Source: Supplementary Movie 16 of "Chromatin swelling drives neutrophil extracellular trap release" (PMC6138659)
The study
The authors use live fluorescence microscopy and atomic force microscopy (AFM) to study the physical side of NETosis, the process in which human neutrophils release their DNA as extracellular traps. Cells are isolated from the blood of healthy donors and stimulated with 100 nM PMA.

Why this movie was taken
It shows a typical AFM measurement on a living cell at 37 °C. The caption does not name the treatment; the text implies a PMA-stimulated cell. There is no fluorescent marker. Top left: cell height map (0 to 6 µm, brighter is higher). Top right: force curve slope, used as a stiffness map (0 to 12 nN/µm, brighter is steeper, i.e. stiffer). Bottom: raw force curve (vertical deflection against head height) for the pixel marked by the yellow square; the square's position and the graph's axes and units can differ between frames. By the methods, each map is generally 8 × 8 force curves over 20 × 20 µm and takes about 6 min. The printed clock runs from 30 to 138 min, presumably after stimulation. Scale bar 5 µm.

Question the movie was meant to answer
Do the height and stiffness of the cell change over time after stimulation, and if so, how?

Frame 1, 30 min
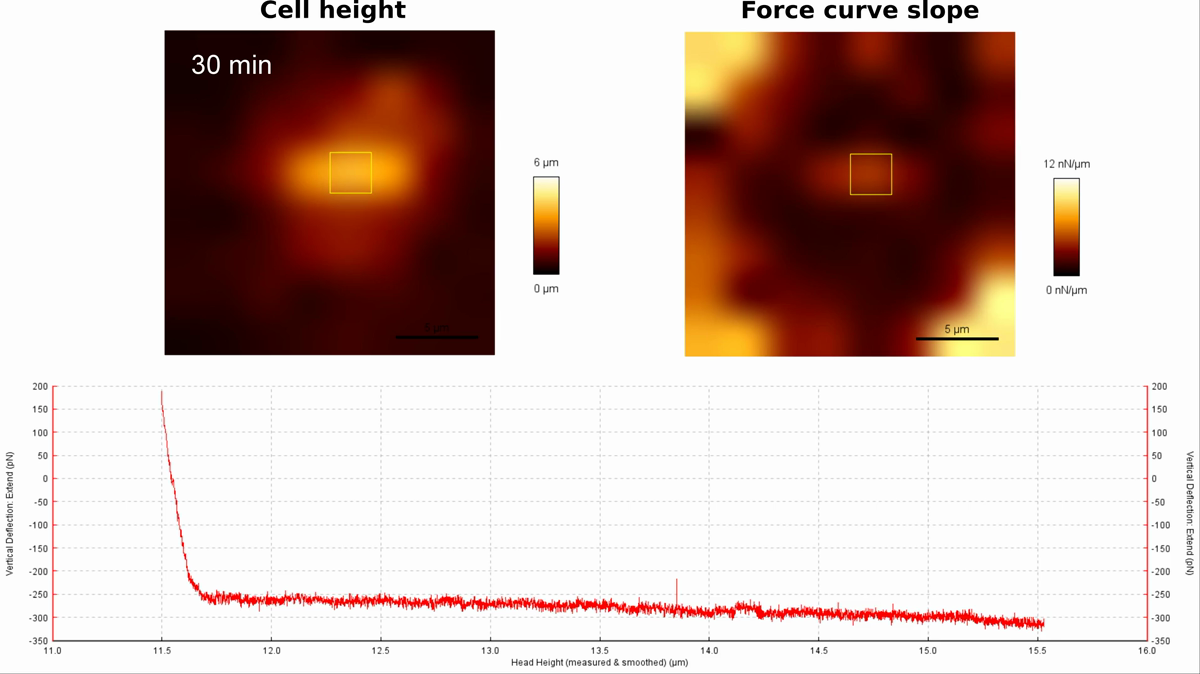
The subject is a single living human neutrophil adhering to a surface, probably PMA-stimulated. Its mechanics come from a contractile actin cortex beneath the plasma membrane, a soft granule-filled cytoplasm and a lobed nucleus packed with condensed chromatin. In other work, PMA activates protein kinase C and the NADPH oxidase. Granule proteases and histone modification then help chromatin decondense and swell, the cytoskeleton is dismantled, and the membrane finally ruptures to release DNA. The AFM tip asks how these changes alter the cell's height and its resistance to indentation.

At 30 min the neutrophil is still a discrete body, adhered and partly spread. Its central dome stands roughly 4 µm high and falls away to lower flanks. The dome resists the tip more than the surrounding cell body: its force rises by about 450 pN within less than 0.2 µm of contact, a slope near 3 nN/µm, while the flanks are softer still. The nucleus or a tensed cortex probably stiffens the summit, but unlabelled maps cannot separate them. The much steeper corners probably report bare substrate. With pixels about 2.5 µm wide, nuclear lobes cannot be resolved, and nothing here yet shows chromatin swelling or rupture.

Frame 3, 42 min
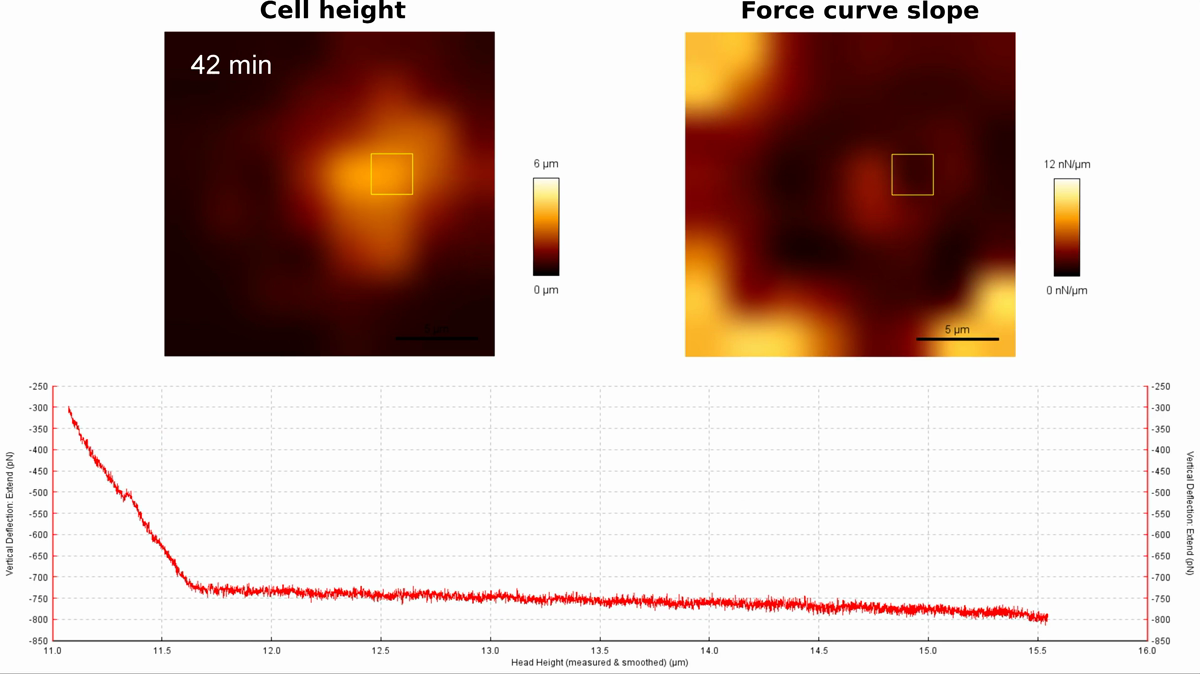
The neutrophil is still intact and actively reshaping, and its central region now yields somewhat more easily to the tip. Its narrow dome first reoriented while staying about 4 µm high and firm. By 42 min it has settled into a broader elevation near 3.5 µm, as cytoplasm and nucleus were presumably redistributed by a living, contractile cortex. The stiff central patch read about 4.5-5 nN/µm at 36 min and has only now weakened to roughly 3, so this is a single late drop, not yet a trend. The surrounding body is unchanged at roughly 1-2 nN/µm.

The selected point, just beside that patch, takes about 0.55 µm of indentation to build some 425 pN, a slope near 0.8 nN/µm, with one small step on the way that could be a local cortical yield or tip slip. It samples a different spot from the 30 min curve, so the contrast between curves partly reflects position. Loss of cortical actin tension or early chromatin loosening could explain the softening; so could the firm nucleus shifting beneath the coarse grid, or movement during the scan. The cell shows no sign of rupture.

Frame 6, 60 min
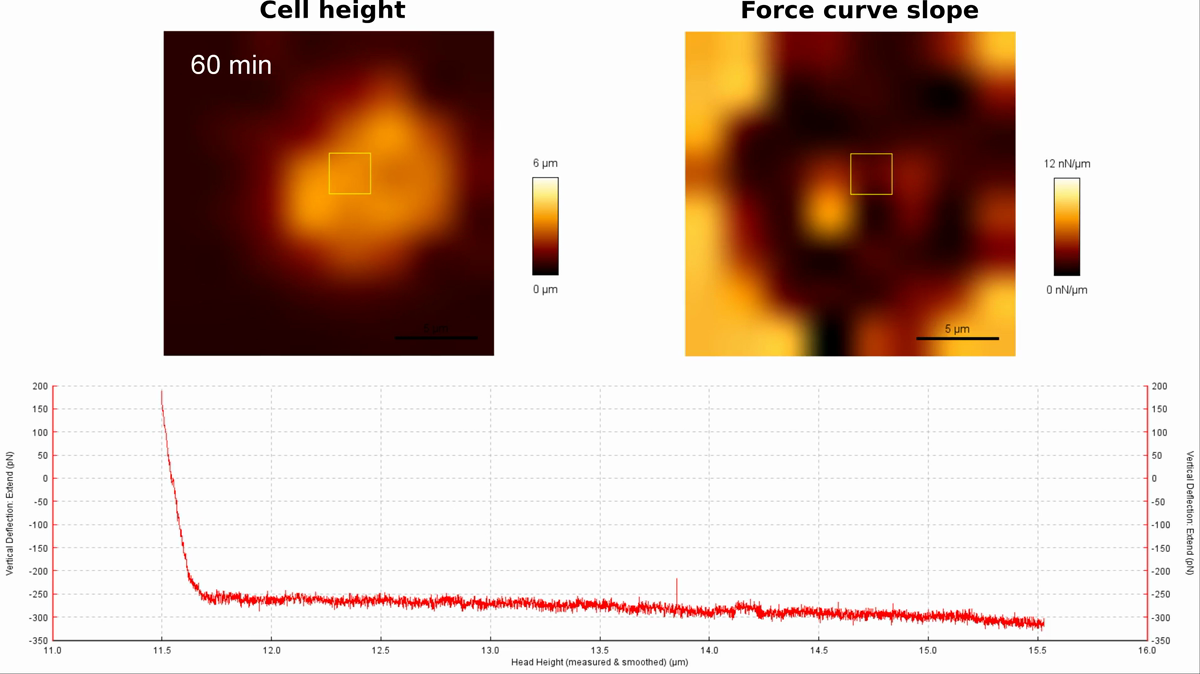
The neutrophil is gathering its spread edge into a rounder, fuller body. The part standing above 2 µm grows from about 60-65 µm² at 42-48 min to about 85 µm² by 54-60 min, and by 60 min the narrow ridge has become a plateau roughly 10 µm across and about 3.5 µm high. The edge withdrew over the same interval: steep, substrate-like slopes replaced soft flank along one side by 48 min and reached most corners by 54 min. Probably the actin cortex is withdrawing thin lamella and loosening adhesions. In other work, rounding like this often accompanies NETosis as chromatin swells; here the broader body could equally be redistributed cytoplasm.

The 42 min softening did not last: the firm central patch recovered to about 4.5-5 nN/µm, weakened again to about 3, and now reads near 7 nN/µm over a raised shoulder of the cell. That site may hold a nuclear lobe or locally tensed cortex, but it spans about one pixel, so a scan fluctuation is possible. The force curve shown for 60 min is a copy of the 30 min curve, down to its noise, so it reports nothing about this moment; the map at the marked site reads only about 2 nN/µm, softer than at 30 min. The 54 min curve from that site needs about 0.4 µm for 420 pN, so the former summit was already yielding more easily.

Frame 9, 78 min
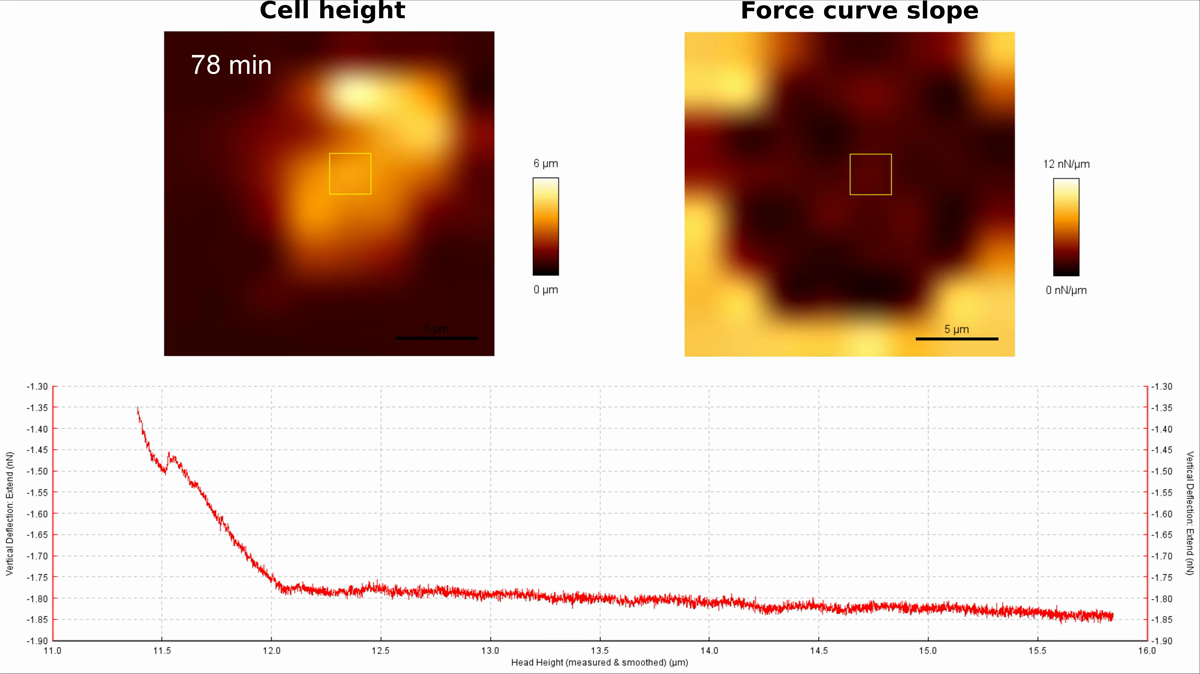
The neutrophil is becoming fuller and more uniformly soft. The part of the cell above 2 µm reaches about 100 µm², from about 85 at 60 min, and one end has risen in steps from about 3.5 µm to just over 4 µm at 66 and 72 min and a little over 5 µm at 78 min, while the opposite end stays near 3-3.5 µm. That raised end is also compliant, so a stiff, packed nucleus pushed upward is a less likely explanation than swelling chromatin, a bleb-like bulge or cytoplasm shifting under a weakened cortex. Unlabelled maps cannot choose among these.

The firm spot seen at 60 min did not last: it broke into scattered patches of about 3-4 nN/µm at 66 and 72 min, and by 78 min the interior reads only about 1-2 nN/µm. The surrounding body read much the same from the start, so what has gone is the firm summit. At the same grid position, about 430 pN now needs 0.65 µm of indentation, against less than 0.2 µm at 30 min and about 0.4 µm at 54 min. A roughly 35 pN dip during loading may be a local cortical yield or tip slip. Actin disassembly probably contributes; in adherent neutrophils given other stimuli it precedes the other visible steps of NETosis [PMC7502743]. The tall, continuous body gives no evidence of rupture.

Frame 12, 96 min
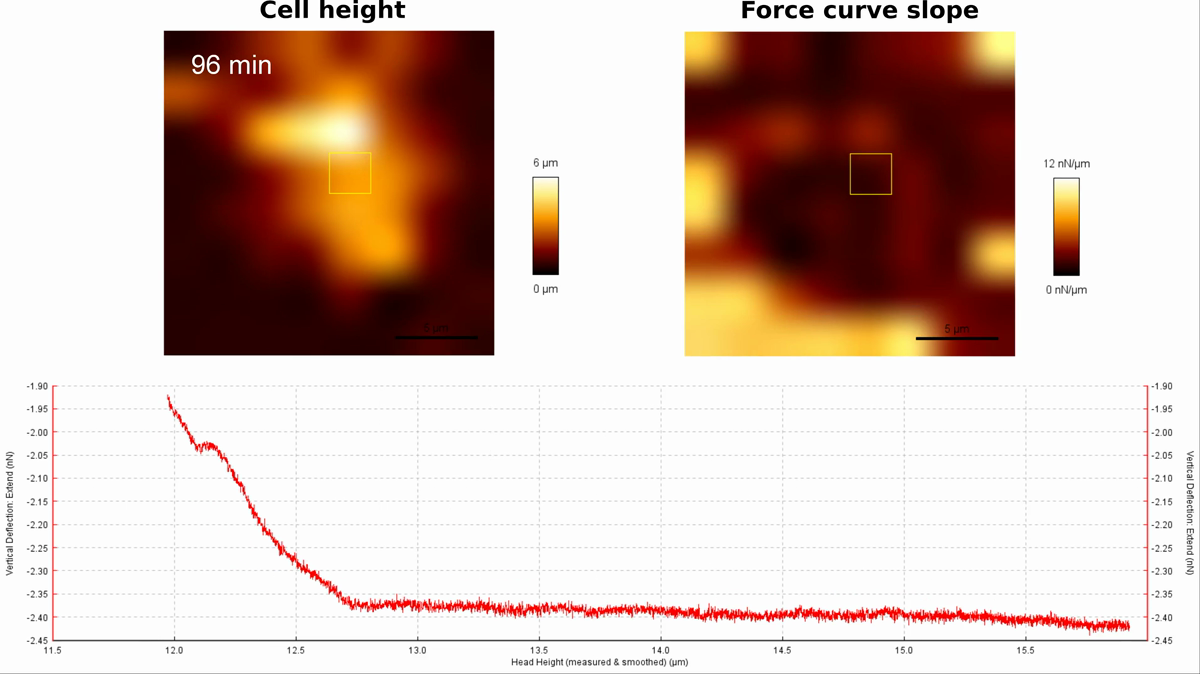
The neutrophil stays soft while its shape becomes unstable. The tall end seen at 78 min subsided to about 4.3 µm by 84 min, and by 90 min the cell was a smooth, rounded dome near 4 µm. So the earlier peak was not lasting, although the fuller body was: about 100 µm² still stands above 2 µm. By 96 min the outline is irregular, with a narrow ridge near 6 µm. Because the ridge fills roughly one scan row, it could be a brief bleb, or the cell or tip shifting during that pass.

The interior remains mostly at 1-2 nN/µm, with only weak patches near 3-4, which now makes loss of the firm summit a sustained state. At the same grid position, some 450 pN takes 0.75 µm, slightly more than at 78 min. A loading kink recurs at 90 and 96 min and may be local yielding of the cortex, but a smaller step was already present at 42 min and slip remains possible, so it is not specific to the softened cell. Low, compliant material now reaches parts of the margin that read as stiff substrate before. Some of it may be membrane or fragments left on the substrate: in other AFM work, activated neutrophils shed a halo of fragments from about 60 min [PMC10486724]. The cell could also be sagging or shifting; rupture is not shown.

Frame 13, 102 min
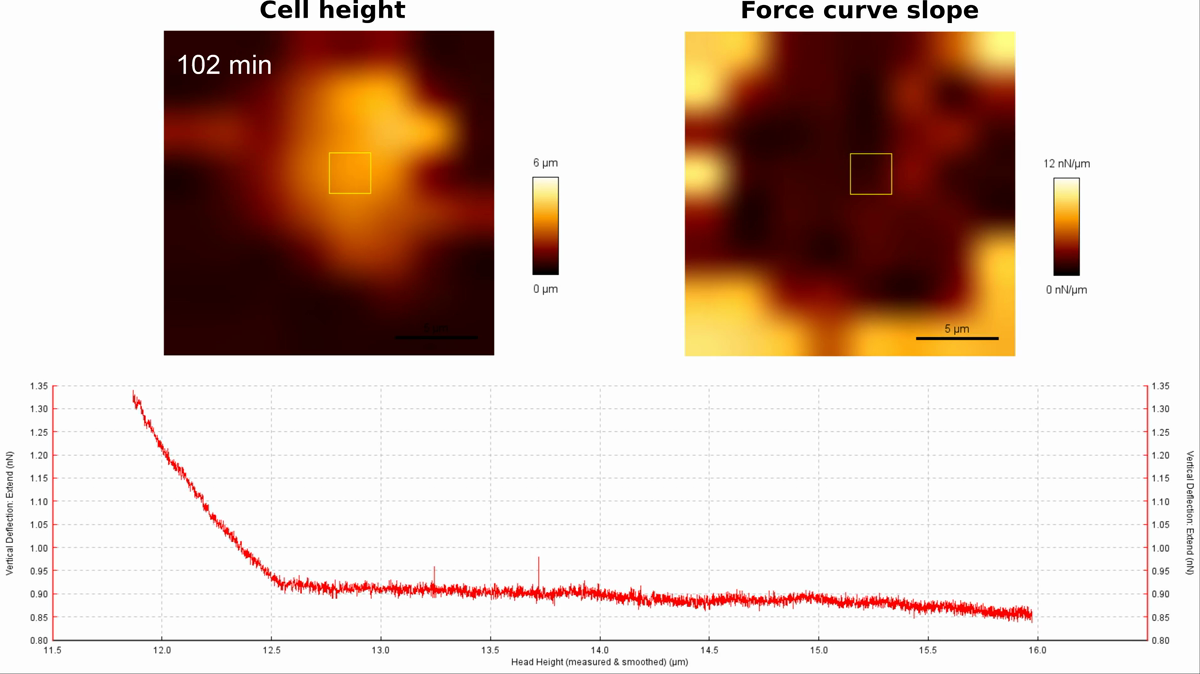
The neutrophil has lost the 6 µm ridge and is again a broad dome, about 4 µm high. That reversal within one map favours a brief bleb or a scan-related shift over lasting swelling. Its body is still soft: the interior reads mostly about 1-2 nN/µm, with a patch near 3 along one flank. At the same grid position, about 410 pN takes nearly 0.7 µm of indentation, an average slope near 0.6 nN/µm that is essentially unchanged from 96 min. So softening has probably levelled off here.

The clear loading kink is absent, so any local yielding of the cortex is intermittent. Low extensions reach outward from opposite flanks, and compliant readings continue over thin margins, while some edges again read as stiff substrate. This could be loosely supported membrane, residual lamella or shed material. A weakened actin cortex around a loosening nucleus would fit this state, but the coherent dome does not show rupture.

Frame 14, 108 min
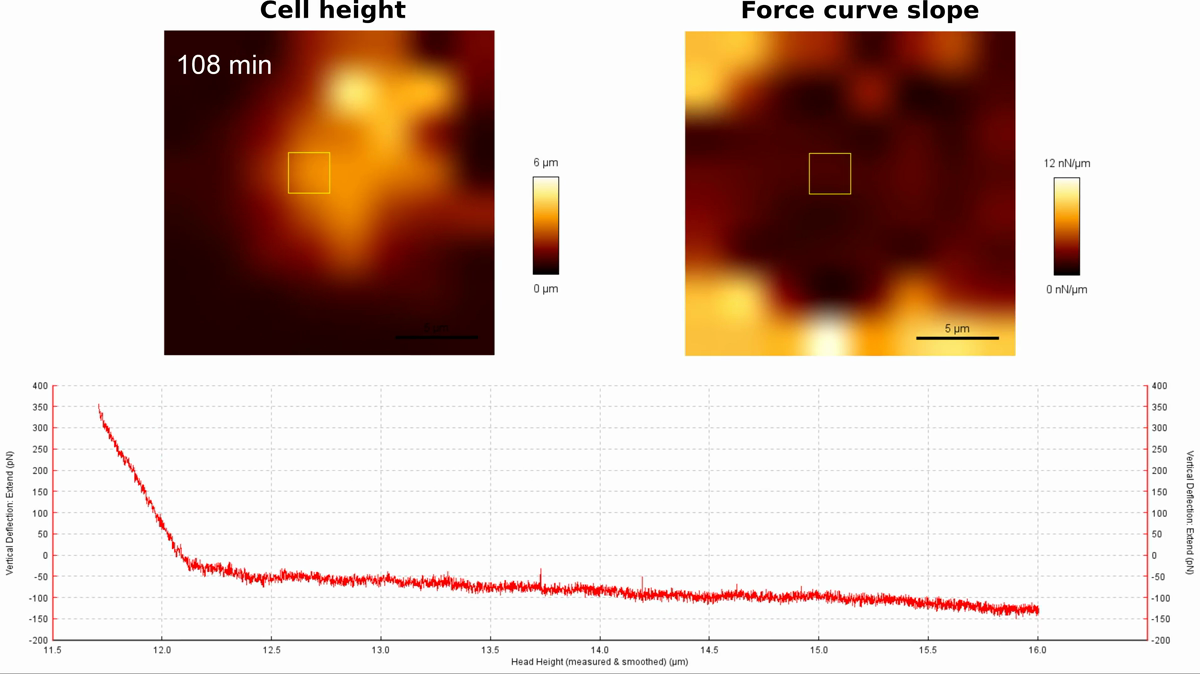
The neutrophil remains soft through its body and has raised a modest local peak, while soft material covers more of its margin. One spot near one end of the dome has risen to nearly 5 µm, against a highest point near 4 µm at 102 min, while most of the body stays at 3-4 µm. That peak reads about 3 nN/µm, slightly firmer than its surroundings. A pressurised bleb or a nuclear bulge could do this, but it spans one pixel and earlier peaks were transient.

The firmer flank patch has faded to nearly the interior's 1-2 nN/µm. On both sides, places that read as stiff substrate at 102 min now read about 1-2 nN/µm, although they remain low. The cell may be spreading thin, poorly supported membrane or shedding material; cell drift is also possible. The sampled point has moved one pixel; there, about 370 pN takes 0.4 µm (roughly 0.9 nN/µm), so the difference from the 102 min curve is not evidence of stiffening. The dome persists, and rupture is not shown.

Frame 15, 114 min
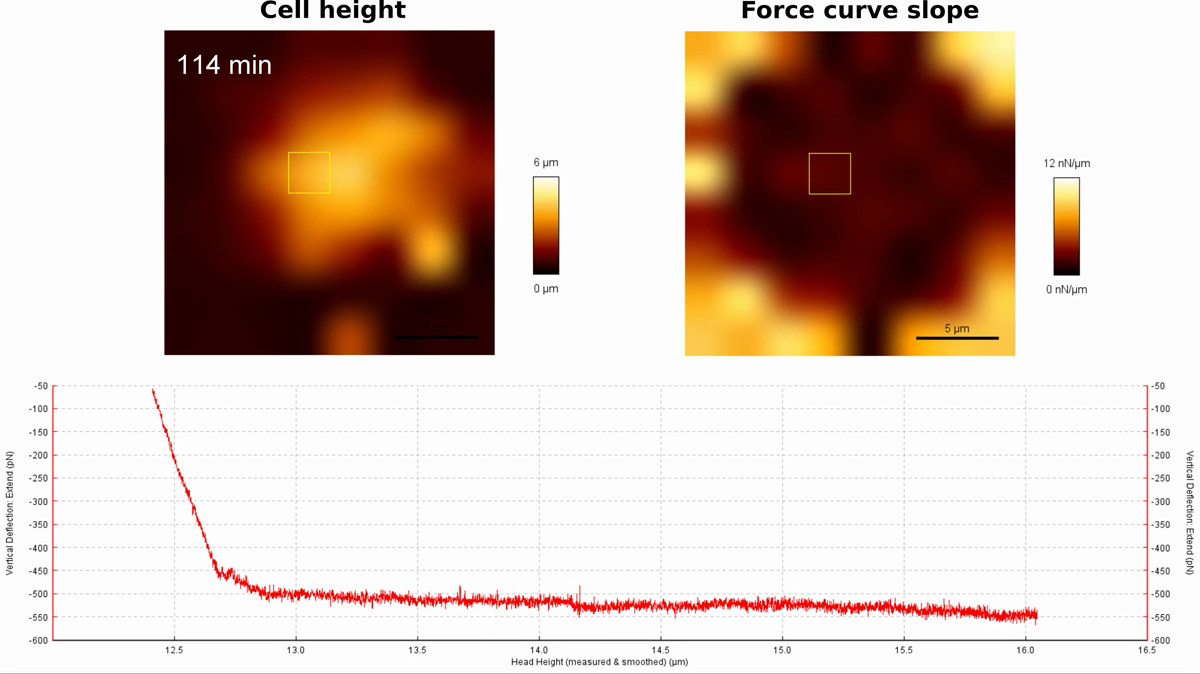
The neutrophil has drawn in its soft margin around a dome that is still soft and about 4.5 µm at its centre. The peak near 5 µm from 108 min is gone, again a one-map event. Much of the margin that read soft at 108 min is back to roughly 8-10 nN/µm, so thin membrane there was probably withdrawn, or the cell shifted; lasting spreading is now less likely.

At the same grid position, the tip meets the cell about 0.5 µm higher, consistent with the raised centre. Some 395 pN builds over 0.28 µm (about 1.4 nN/µm) after a small kink near contact. That is a little steeper than at 108 min, but the interior still reads about 1-2 nN/µm, so the cell has not recovered its stiffness.

Two one-pixel features are new: a peak at the flank, and, outside the dome, a very soft patch a little over 2 µm high where stiff substrate read before. The patch could be a bleb, a shed fragment or escaping chromatin, or a false early contact; it alone does not establish rupture.

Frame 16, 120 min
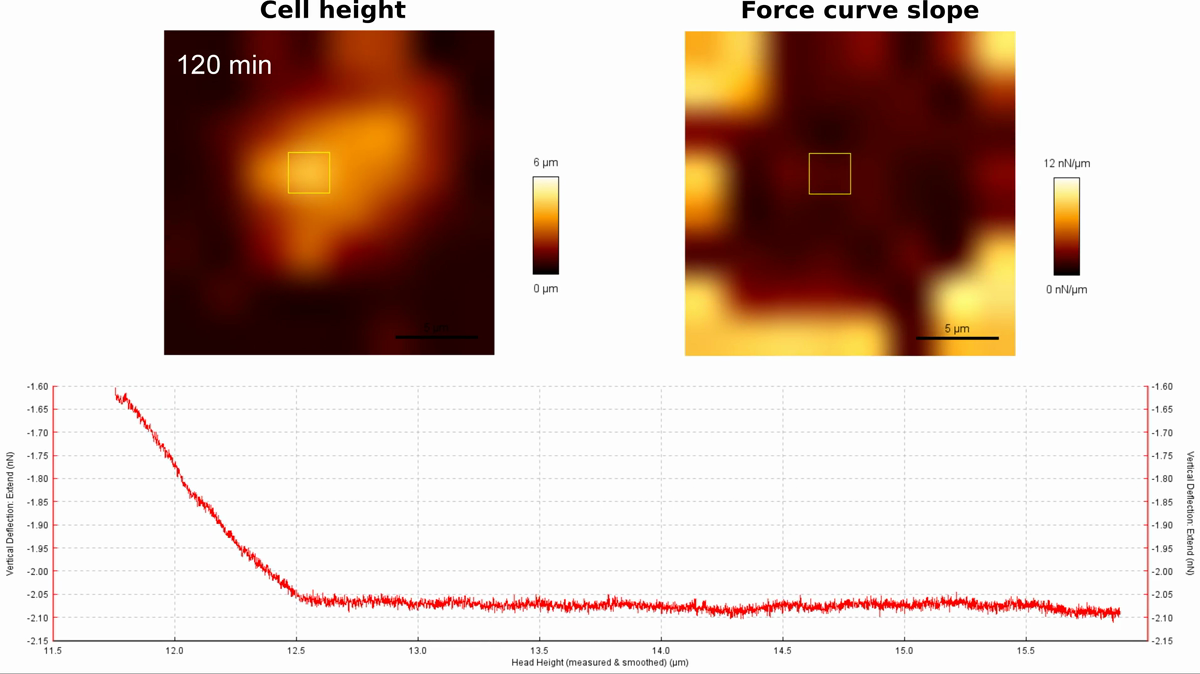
The neutrophil stays soft and keeps a coherent central dome, about 4 µm high, so the small rise in resistance at 114 min was not a recovery. At the same grid position, about 440 pN now takes roughly 0.75 µm of indentation (near 0.6 nN/µm), as at 96–102 min, and the interior still reads about 1-2 nN/µm. The kink near contact is gone. This fits a persistently weakened actin cortex over a soft interior; chromatin loosening may contribute, but these maps cannot show it.

The cell's edge remains unsettled. The flank peak has disappeared, and the outlying patch has dropped from just over 2 µm to near substrate level, although a compliant spot remains close by. A new low rise, about 2 µm high, appears at the opposite margin. Blebs, loose membrane or drifting fragments could all explain such turnover, as could false early contact. Without a collapse of the dome, rupture is not shown.

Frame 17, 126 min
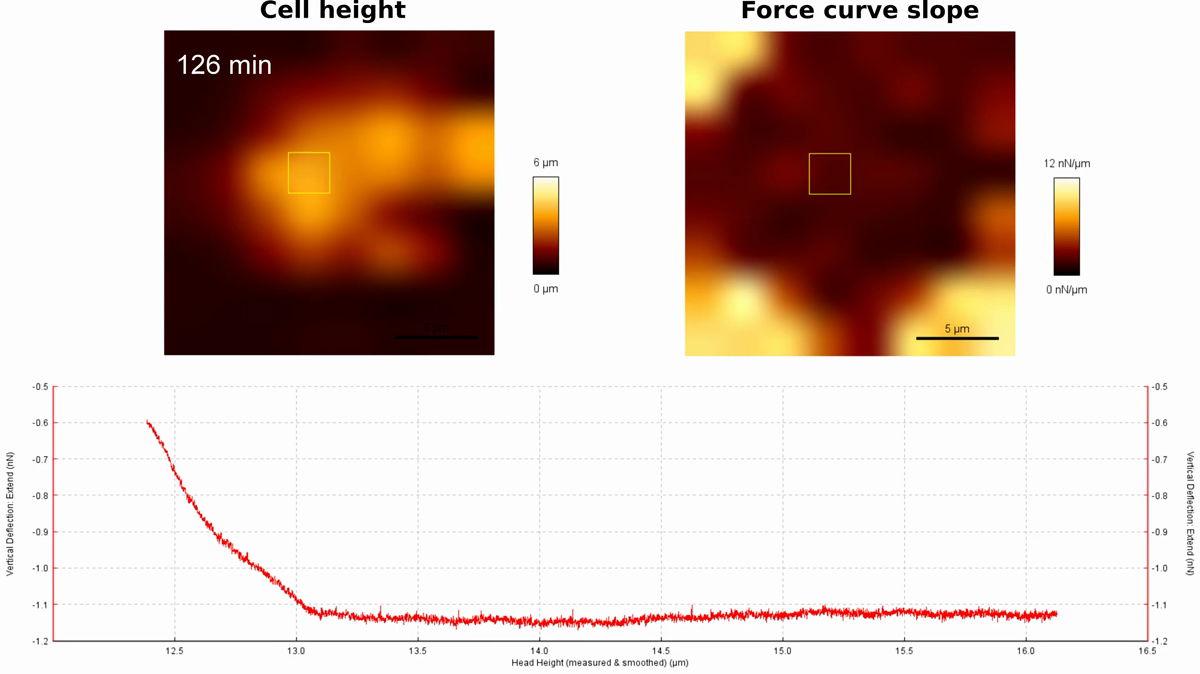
The neutrophil stays soft, but its body is losing its single-dome outline as material rises along one side. A ridge now runs from the dome to the nearest map edge, where ground near substrate level at 120 min stands about 3.5 µm high and reads only about 1-3 nN/µm. This could be a large bleb, displaced cytoplasm under a weakened cortex, released chromatin, or another cell or fragment entering the scan. The dome persists near 4 µm, so rupture is not established. On the opposite flank, the stiff patch has become compliant while staying low; the 120 min marginal rise is gone.

At the same grid position, some 520 pN takes about 0.65 µm, with slope increasing from roughly 0.5 to 1.1 nN/µm as the tip deepens. A soft outer layer over firmer contents could do this, but so could the growing contact area. Contact occurs 0.5 µm higher in head position without a taller mapped centre, so the similar shift at 114 min was weak evidence of rising.

